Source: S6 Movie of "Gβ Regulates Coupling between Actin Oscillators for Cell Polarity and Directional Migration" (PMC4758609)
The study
The authors examine how the actin cytoskeleton of Dictyostelium cells is organised for polarity and migration. They use a rapamycin-based system to pull the G-protein subunit Gβ away from the plasma membrane, and compare such cells with cells in which Gβ is left in place.

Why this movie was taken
It follows actin foci at the edge of a cell during a recording that includes a polarization event. The caption cites a figure number that does not exist; the matching figure appears to be S18 Fig, which shows a cell with unsequestered (functional, wild-type-like) Gβ. The exact strain is not stated for the movie. The single grey channel is LimE-GFP, a reporter of F-actin (brighter where there is more). Fluorescence imaging is in the plane where the cell touches the coverslip. There is one panel, with no printed clock or scale bar. The interval is probably 1 s (the usual rate in the paper), over 301 frames.

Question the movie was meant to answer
How does F-actin at the cell edge behave over time, and does its pattern differ between polarized and unpolarized periods?

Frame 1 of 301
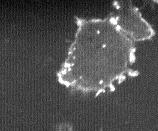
This Dictyostelium cell crawls by assembling branched F-actin just under its membrane, and LimE-GFP binds those filaments, so the bright regions are where polymer is concentrated on the face touching the glass. In work on these cells, Ras and PI3K activity drives Rac and SCAR/WAVE, which switch on Arp2/3 to push out protrusions, while myosin II and cortical crosslinkers hold the rear and flanks. Gβγ passes chemoattractant receptor signals to this network, and the study asks whether it also helps organise the network into one front. In this cell Gβ is probably still at the membrane, so the movie would show the intact behaviour: whether edge foci come and go everywhere, or gather at one side when the cell polarizes.

At the start the cell has no single dominant front. F-actin is concentrated in several separate places: a cluster at one corner, a row of short, stubby projections along the adjoining margin, and smaller patches near the contact with a neighbouring cell. Thinner cortex links them. The few isolated interior puncta are probably ventral actin foci or endocytic sites. This pattern suggests competing protrusive sites in an unpolarized cell, though one frame cannot show which are growing or retracting.

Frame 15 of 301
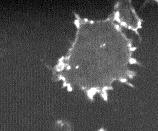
The cell stays unpolarized, but its edge F-actin is being rebuilt within seconds, so the competing sites inferred earlier do turn over. On the flank below the neighbour, a continuous actin bar breaks up over about ten frames into separate foci, some with tapering projections. The lower margin, initially diffuse, builds two strong, outward-pointing foci. The side margin leading to the upper corner loses its small puncta and becomes smooth and concave, and a faint, thin flap beyond the lower corner spreads, then dwindles to wisps. No site wins, and the cell body hardly moves.

Such turnover probably reflects local bursts of Arp2/3 nucleation followed by disassembly by cofilin and coronin. The smooth, bowed margin is probably under cortical tension between anchored corners, and some spikes may be retraction fibres rather than growing filopodia. The neighbour withdraws, opening a gap. One interior focus persists while two others vanish, so ventral lifetimes also vary.

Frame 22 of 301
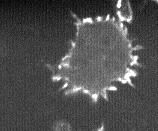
The cell spreads its edge F-actin more evenly around the perimeter, still without choosing a front. The upper margin, thin cortex with a few puncta near one corner, builds a row of separate foci within about four frames, and its shallow concavity straightens. Meanwhile the dense cluster at the opposite lower corner dissolves into faint strands, the two large lower foci shrink, and foci on the lower flank beyond the neighbour enlarge and partly merge. The cell body stays in place, so this is redistribution of polymer, not translocation.

Simultaneous gain and loss could reflect competition for a shared pool of actin or Arp2/3, or independent bursts that happen to coincide. The straightening suggests weak local protrusion against cortical tension. Beside the neighbour, which keeps withdrawing, the shoulder grows a diffuse, ruffle-like band, perhaps spreading into the freed space. The long-lived interior focus has now faded, so it was transient too.

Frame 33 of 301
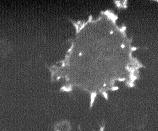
The cell gathers its evenly spread edge F-actin into fewer, larger clusters, but these still sit on different sides, so it remains unpolarized. Along the upper margin, the row of foci thins over the first few frames, then a compact LimE-rich patch builds at the corner nearest the departing neighbour and pushes outward. The opposite upper corner is drawn in behind its branched projections, leaving an oblique margin. Local Arp2/3 nucleation probably drives the advancing corner, with cortical tension pulling in the other. The diffuse band on the shoulder did not spread: it condensed into one focus.

The lower flank foci merge into a broad, ruffle-like mass, while part of the lower margin loses its foci and bows inward. A spike beside it lengthens at its tip, which favours growth over a purely passive retraction fibre.

From about frame 29, new interior puncta appear within a few frames; the first stays nearly fixed. They are probably ventral foci or endocytic actin bursts assembled in place.

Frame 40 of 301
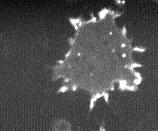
The cell turns its largest F-actin mass into a small lobe, so one of the competing sites is now behaving like a true protrusion. On the lower flank, the ruffle-like mass splits by frame 35. LimE-GFP then becomes confined to a curved rim around a paler interior that is continuous with the cytoplasm. New filaments probably assemble under the advancing membrane while the older network behind is disassembled; a cup forming against the glass is an alternative.

Nearby, the two lower spikes become joined by an actin arc as the margin between them fills in. The flank spike above the lobe lengthens steadily, again favouring growth. By contrast, the edge beneath the upper corner bows inward and leaves its shoulder focus standing out, perhaps held by adhesion.

Strong foci persist at both upper corners, so polarity is not established. Inside, one punctum appears and fades while another brightens in place, supporting brief local assembly.

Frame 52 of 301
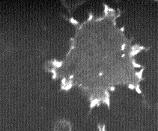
The lobe that looked like a winning protrusion stalls, so the cell remains unpolarized. LimE-GFP disappears from its lower rim by about frame 46, leaving a thin, concave margin, and the actin held at its tip then breaks into separate foci without clear further advance. Local Arp2/3 activity has probably dropped while disassembly continues, with cortical tension bowing the freed edge inward. Calling it a true protrusion was premature.

The neighbouring pair of lower spikes now does what the lobe did. Their connecting arc thickens into a dense mass by frames 44–46, then clears from its base while actin stays at the outward-shifted edge, supporting assembly at the membrane with disassembly behind.

Elsewhere, the flank spike fades and a ruffle grows from its base, while the opposite lower corner extends a faint flap and then gains strong foci.

Inside, the flank-side pair of puncta swells and shrinks in place over the interval. A central punctum lasts about eight frames (43–50), and as it fades a second one appears nearer the lower margin from about frame 51, so each is a separate, short burst.

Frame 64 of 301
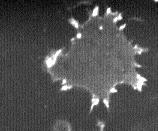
The cell still has no single front: one corner organises a broad actin band while the lower lobe breaks down. At the corner away from the flank that held the pair of puncta, two separate foci join by about frame 56 and sharpen into a continuous rim. The cluster just below them dissolves and cytoplasm fills the gap between. The outer edge gains little ground, so this is mostly filling in, probably Arp2/3 assembly at the membrane with disassembly behind it. Compact foci then re-form where the lower cluster had been, so that site probably stays primed or adhesive.

The lower spike pair does not sustain its advance. Its joining bar peaks near frames 54–56, then fragments, and the margin between the spikes draws back, repeating the first lobe's stall. Elsewhere, the flank ruffle shrinks to spikes while the corner beneath it gathers a dense mass, and the upper projections strengthen.

Inside, the paired puncta are gone by frame 56. The punctum that appeared at 51 lasts about ten frames and is gone by about 61–62, just as another appears near the upper margin, again consistent with assembly in place. This lifetime is close to the roughly 9 s of WASP and Arp2/3 spots, which sit at clathrin pits in other Dictyostelium cells (PMC6926487), so an endocytic burst is a reasonable guess.

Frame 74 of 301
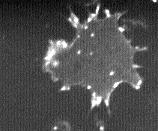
The cell's broad actin band becomes its most active protrusion, but other sites persist and no single front is established. At that corner, LimE-GFP condenses into a dense rounded mass by frames 66–67 while its arm lengthens along the adjoining margin. By frames 71–74 the mass has opened into a ragged ruffle that extends toward the upper projections, with paler cytoplasm behind. This goes beyond the earlier filling in, and probably reflects an Arp2/3 burst spreading sideways while older network disassembles. Along the concave margin beside it, a straight bar forms by about frame 69, then thins; it may be cortical actin under tension.

The opposite lower corner loses its dense mass, leaving a small rim that draws slightly inward. One lower spike regains a thick cluster while an actin arc lines the margin beside the other, so stalled sites can reactivate.

Inside, the older upper punctum fades as several new ones appear between frames 67 and 71. The central one peaks near frame 69 and dims by 74, again suggesting brief assembly in place.

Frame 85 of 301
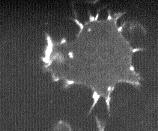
The cell now concentrates its strongest edge F-actin in one bar, while most other sites thin, but it gains little ground there and is not yet clearly polarized. The ragged ruffle condenses by frames 78–79 into a dense, straight band that lengthens along the edge, whereas its sideways arm shrinks to a single focus. The earlier sideways spread was therefore not sustained. From about frame 81 a diffuse LimE-GFP haze appears behind the bar, perhaps network being shed or disassembled, or a ruffle partly lifted from the glass.

Along the upper margin, broad clusters slim into spikes. The lower pair also thins to tapered strands by frames 79–81, then one thickens near its base, so these sites still reactivate. The opposite lower corner brightens until about frame 81 and then fades to a faint, thin flap, with a compact focus forming just above it.

Inside, the earlier puncta fade by about frame 79. A new one brightens abruptly behind the bar by 81 and persists, again suggesting local assembly.

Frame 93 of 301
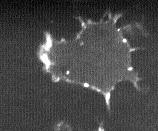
The cell tips further toward one-sided organisation: its dominant actin bar starts to push outward while several competing projections collapse, though polarity is not yet secure. From about frame 89, softer LimE-GFP spreads beyond the middle of the bar, and by frame 93 the bar has bowed outward and partly split into two dense masses. New filaments probably assemble under a slightly advancing membrane. The haze behind clears by about frame 89, which fits disassembly or a ruffle settling.

On the lower margin, the spike nearer the bar thins, shortens and is gone by frame 92, leaving its partner as a single anchored tip. The edge between this tip and the bar side is pulled nearly straight, probably by cortical tension, yet a compact focus grows on it from frame 89. Upper spikes also fade and that margin draws in slightly, while flank foci persist or form anew, so suppression elsewhere is incomplete.

The punctum behind the bar fades by frame 92 as another assembles near the lower margin.

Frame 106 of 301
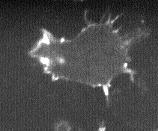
The cell now looks close to polarized: the dominant actin bar becomes an advancing front while most of the remaining perimeter loses foci and draws in. Between the bar's two dense masses, diffuse LimE-GFP spreads outward by frames 97–99. It then clears from behind, so that by frames 104–106 a pointed lobe is edged mainly by a thin rim on one side, with paler cytoplasm inside. Arp2/3 assembly probably follows the moving membrane as older network disassembles, while the nearly stationary masses may be adhesive shoulders.

Opposite the front, the flank foci fade in turn and are mostly replaced by haze by frame 102, and that margin retracts slightly. The compact focus on the straight lower edge also disappears between frames 99 and 102. Upper projections thin to strands as their margin smooths, so they are now probably retraction fibres. The lower spike and a corner focus persist, so suppression is incomplete.

The earlier puncta vanish by about frame 99; a broader patch appears behind the front from frame 104, perhaps a ventral actin burst.

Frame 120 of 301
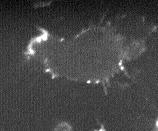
The cell now looks polarized: it confines its dense edge F-actin mainly to one front arc, leaving only small foci elsewhere. Along the upper side of the lobe, the thin rim thickens through frames 111–120 into a continuous curved band, ending in a new dense mass at the tip. The tip advances only slightly, so polymer accumulates faster than the edge moves, probably through sustained Arp2/3 assembly. The lower mass first lengthens, then breaks up abruptly between frames 111 and 115, leaving two small foci; this weakens my suggestion that both masses were stable adhesive shoulders.

The diffuse LimE-GFP of the cell body has fallen by about half since about frame 80. The reporter may be drawn into the front's polymer, or the body may be thinner or less pressed to the glass, which would also dim weak cortex.

Away from the front, the upper projections thin or detach by frame 113, consistent with retraction fibres. The lower spike fades to a strand while two compact foci form beside it by frame 118, so small actin bursts continue. Opposite the front, a tapered extension gives way to broad haze, perhaps a withdrawing tail or flap lifting from the glass. The ventral patch vanishes by frame 111, making it brief.

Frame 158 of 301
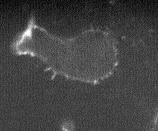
The cell is now clearly polarized: it sustains one front, pulls in its rear, and settles its sides and rear into a thin, nearly continuous cortex. The front arc stays dense but gains little ground until about frame 139, then advances faster. By about frame 148 diffuse LimE-GFP fills the gap between its two masses, and by 158 it has become a wedge-shaped front rimmed with F-actin around paler cytoplasm. This probably reflects sustained Arp2/3 assembly at the membrane with disassembly behind.

Opposite the front, the haze and its strand dwindle by frame 133 and the rear becomes rounded, supporting a withdrawing tail or flap. The cell's footprint on the glass is now about a quarter smaller than before the bar formed. Suppression of foci lags: bright ones still appear along the lower margin through about frame 136, then flatten into a thin line, while rear foci last until about 148. Myosin II and crosslinkers probably hold this smoother cortex, though neither is imaged. Small foci and two stubby lower spikes remain, the latter perhaps adhesive.

Interior puncta are no longer evident. The body stays dim, but those lower foci show brightly in the same dim period, so dimming alone is unlikely to hide them.

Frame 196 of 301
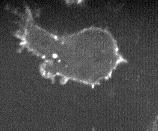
The cell loses its single front and returns to competing protrusive sites, so the polarized state was transient. At frame 164 the front is still a continuous F-actin arc, but by 171 it splits toward two corners and by 177 most of its dense rim has gone. One side becomes a faint, fraying flap, while the other keeps spikes and tufts and draws back slightly. Arp2/3 assembly has probably dropped there as disassembly continues.

The first sign of activity elsewhere comes earlier, inside the cell. A ventral punctum appears at about frame 166, before the split is clear, and lasts about 14 frames; a second lasts from 171 to about 183, and others follow. Both stay in place, as expected for local ventral or endocytic actin bursts. The body's diffuse LimE-GFP also recovers from about frame 167 to 189, but the first punctum is already bright while the body is dim.

Beside the old lower spikes, a ruffle builds between frames 183 and 190 and becomes a rounded, F-actin-rimmed lobe by 196, either a new pseudopod or a cup. At the former rear, a strong focus appears by 190 and becomes a pointed projection by 196, as the cortex nearby gains foci. This suggests that inhibition away from the front has weakened, though cause and effect cannot be separated.

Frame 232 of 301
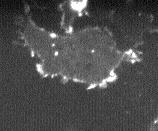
The cell shifts its strongest edge F-actin to the former rear and lower margin, but spreads it over several sites, so no new front is secured. At the former rear, the pointed projection extends quickly by frame 202, with LimE-GFP concentrated at its outer edge. It then advances slowly while its tip branches, leaving a dense cluster on a narrow neck by 232. Arp2/3 probably keeps assembling filaments there, while the neck limits how much cytoplasm follows.

Along the lower margin, a small spike becomes a bar by frame 214, fragments by 220, then rebuilds into a thick band. The rounded lobe flattens by 208 without visibly closing into a vesicle, suggesting a failed pseudopod or aborted cup, yet dense actin returns there by 232. The old front frays into faint strands.

The neighbour's actin-tipped process reaches the upper margin by about frame 222–223, too late for contact to have triggered the reactivation. A focus strengthens on the margin beside it from about frame 221. Interior puncta keep turning over, as in the earlier unpolarized period.

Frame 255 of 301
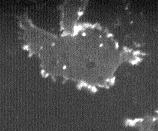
The cell remains unpolarized: it dismantles much of its edge F-actin, then rebuilds it at several sites. By frame 240 the thick lower band and the mass at the old-front side's lower corner have thinned; interior puncta stay bright, arguing against a simple focus change. Meanwhile the frayed old front rounds up with foci along its rim, but this revival fades to wisps by 255. Lower-margin foci reappear from 243 and merge into a dense cluster by 255, probably through renewed Arp2/3 bursts at a still-permissive site.

The former-rear projection keeps its actin-rich, branching tip as its neck widens and fills with cytoplasm, so the neck constrained it only temporarily. Along the upper margin, a thick band builds between 251 and 255 beside the neighbour's broadened process, with separate foci farther along. Contact might promote this, but the neighbour's own actin cannot be separated at the junction.

Interior puncta dim while others appear at new positions, again favouring local assembly over movement.

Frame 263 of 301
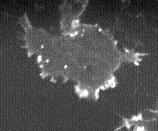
The cell shifts its strongest edge F-actin to the lower margin, where a small lobe starts to push outward, but scattered foci elsewhere mean polarity is not re-established. By frame 258 the dense lower cluster has parted into two masses. Both move outward, and by 262–263 paler cytoplasm fills the space between them, while the mass nearer the former rear is joined to that corner by a continuous actin band. Arp2/3 assembly is probably advancing the membrane there while older network disassembles; a cup remains possible.

The thick upper band thins to fine cortex with small foci by about frame 260, although the neighbour is still touching. This weakens my suggestion that contact promoted it. The former-rear projection loses most of its tip actin but keeps a long spike. On the old-front side, edge foci fade as others strengthen lower down.

Inside, the upper punctum brightens around frames 258–259 and is gone by 262, the lower one persists almost in place, and two more appear toward the old front.

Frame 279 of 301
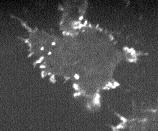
The cell makes its lower lobe lopsided: one wall retreats while the other keeps advancing, and because foci persist on other sides the cell stays unpolarized. Through frame 271 the lobe lengthens between F-actin-rich side walls, with paler cytoplasm filling it, which favours a pseudopod over a cup. By 274 the walls break into foci. The wall toward the old front then shrinks and draws back, probably because disassembly there outpaces Arp2/3 assembly. The wall toward the former rear keeps a dense tip surrounded by haze, perhaps membrane partly off the glass, and this tip moves outward steadily through 279. The band linking it to the former-rear corner splits.

Meanwhile, separate foci strengthen along the old-front side, and a row appears on the upper margin by 276, then dims. The former-rear projection loses tip actin by 274, then builds a compact cluster nearer its neck. From about frame 266 a faint strand reaches out beyond the old-front corner, which has not yet moved, and the corner narrows behind it by 279. It is probably a thin filopodium, or actin refilling an old fibre, rather than a fibre newly left by retreat.

Inside, the lower punctum is gone by 266; the central one brightens, then fades by 274–276. Others appear beside the lobe and toward the old front.

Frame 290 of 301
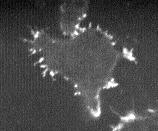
The cell rebuilds the lower lobe around the wall that kept advancing. By frame 281 the haze at its tip sharpens into an F-actin rim, and by 283 the rim almost encloses paler cytoplasm. The tip continues outward without retracting, a little faster until about 287, then slows; by 290 actin is concentrated there while the side walls thin. The haze was therefore more likely membrane settling onto the glass than lifting off. The near-ring could be a cup, but its base opens into the cell body, which favours a pseudopod with Arp2/3 assembly at the tip and disassembly behind.

The cell is still not polarized. Old-front foci thin to spikes by 285, then become compact again, and the upper margin keeps a changing row of foci. The old-front strand shortens as a focus builds at its base, so it is being drawn in or disassembled.

Interior puncta fade in turn and are almost gone by 290, as the body's diffuse LimE-GFP again begins to fall. Both resemble the polarized period, but here many edge foci remain, so neither by itself marks polarity.

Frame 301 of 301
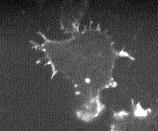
The cell shifts activity toward the lower lobe while its old-front side retracts, so it ends more one-sided, though whether this leads to renewed polarity is unknown. From frame 294 LimE-GFP spreads inside the lobe, and by 297–301 the lobe swells sideways into a bulb edged by a thick, curved F-actin wall. Arp2/3 assembly is probably broadening along the membrane. The wall now partly crosses the base, so a macropinocytic cup is again plausible and my preference for a pseudopod is weaker; no closure is visible.

Old-front foci thin into spikes by about frame 297. By 301 that corner has drawn in, leaving smooth cortex above, spikes, and one focus outside the margin, consistent with contraction past adhesive retraction fibres. The upper foci fade as the neighbour's process dims, and the former-rear projection narrows. These losses resemble those before the earlier polarization, but several foci persist.

A single punctum appears near the lobe's base at frame 292, brightens within three frames and stays in place, again suggesting local assembly.

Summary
This Dictyostelium cell probably builds edge protrusions through Arp2/3-driven actin bursts and removes them by disassembly, while cortical tension draws in quieter margins. Only F-actin (LimE-GFP) is imaged, so these mechanisms come from other work. Assuming 1 s per frame, the cell spends about the first 90 s unpolarized: foci appear, merge, split and fade within seconds all round the edge, and small lobes stall (about 40–64 s). A dense bar forms at one side by about 79 s, bows outward from about 89 s and becomes an advancing lobe by 106 s, while most other sites thin. The cell looks polarized by about 120 s and clearly so by 158 s, with one actin-rich front, a withdrawn rear, a footprint about a quarter smaller, and thin cortex along its sides and rear. The front splits by about 171 s and has lost most of its rim by 177 s. Competing sites then return until the end. A lower lobe advances from about 260 s and swells as the old-front side retracts; the outcome is unknown.

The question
The movie answers partly. Edge F-actin does differ between states in this cell. Unpolarized, it forms short-lived foci on several sides at once (frames 1–85 and 177–290). Polarized, it concentrates in one sustained front, with few foci and thin cortex elsewhere (clearest around frames 145–164). The richest quarter of the edge holds about 0.4 of the bright edge signal before frame 80, 0.8–0.9 around frames 145–164, and about 0.5 after frame 185. The change is gradual: a few foci persist at frame 106, and bright lower ones still appear through about 136. It is also reversible, since foci return after the front breaks up (frames 171–196). The body's diffuse LimE-GFP roughly halves while the cell is polarized, so part of the thinner cortex could reflect weaker contact with the glass; the concentration into one front remains when signal is scaled to the body. This is one cell with one polarized episode. The movie has no Gβ-sequestered comparison, so it cannot show that Gβ causes this organisation.

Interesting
1. Interior puncta are scarce while the cell is polarized, and the first returns at about frame 166, a few seconds before the front visibly splits. Many last about 8–15 s, near the roughly 9 s of WASP/Arp2/3 spots, which sit at clathrin pits (PMC6926487). Front and puncta may compete for actin machinery, or the puncta may be adhesion-related: cells with more ventral actin foci migrate more slowly (cited in PMC10983970). Confidence is low, because puncta also nearly vanish at frame 290 without polarity, and the body dims in both periods. Count puncta across many cells, with clathrin, paxillin and Arp2/3 markers.

2. Stalled edge sites often reactivate in the same place, such as the lower spikes (frames 54–85). Other work describes a memory of about 20 s for the last pseudopod's position, attributed to local SCAR/WAVE modification (PMC7877599); adhesion is an alternative. Confidence is moderate for recurrence, low for cause. Image SCAR/WAVE with an adhesion marker, and test less adhesive surfaces.

3. The bar is dense by about frame 79, before its edge clearly advances, and foci elsewhere are lost gradually from about 81 on. Polymer may have to build up before it overcomes tension and suppresses rivals. Confidence is low from one event. Measure front F-actin, edge speed and myosin II across many polarizations, then perturb Arp2/3 or myosin II.

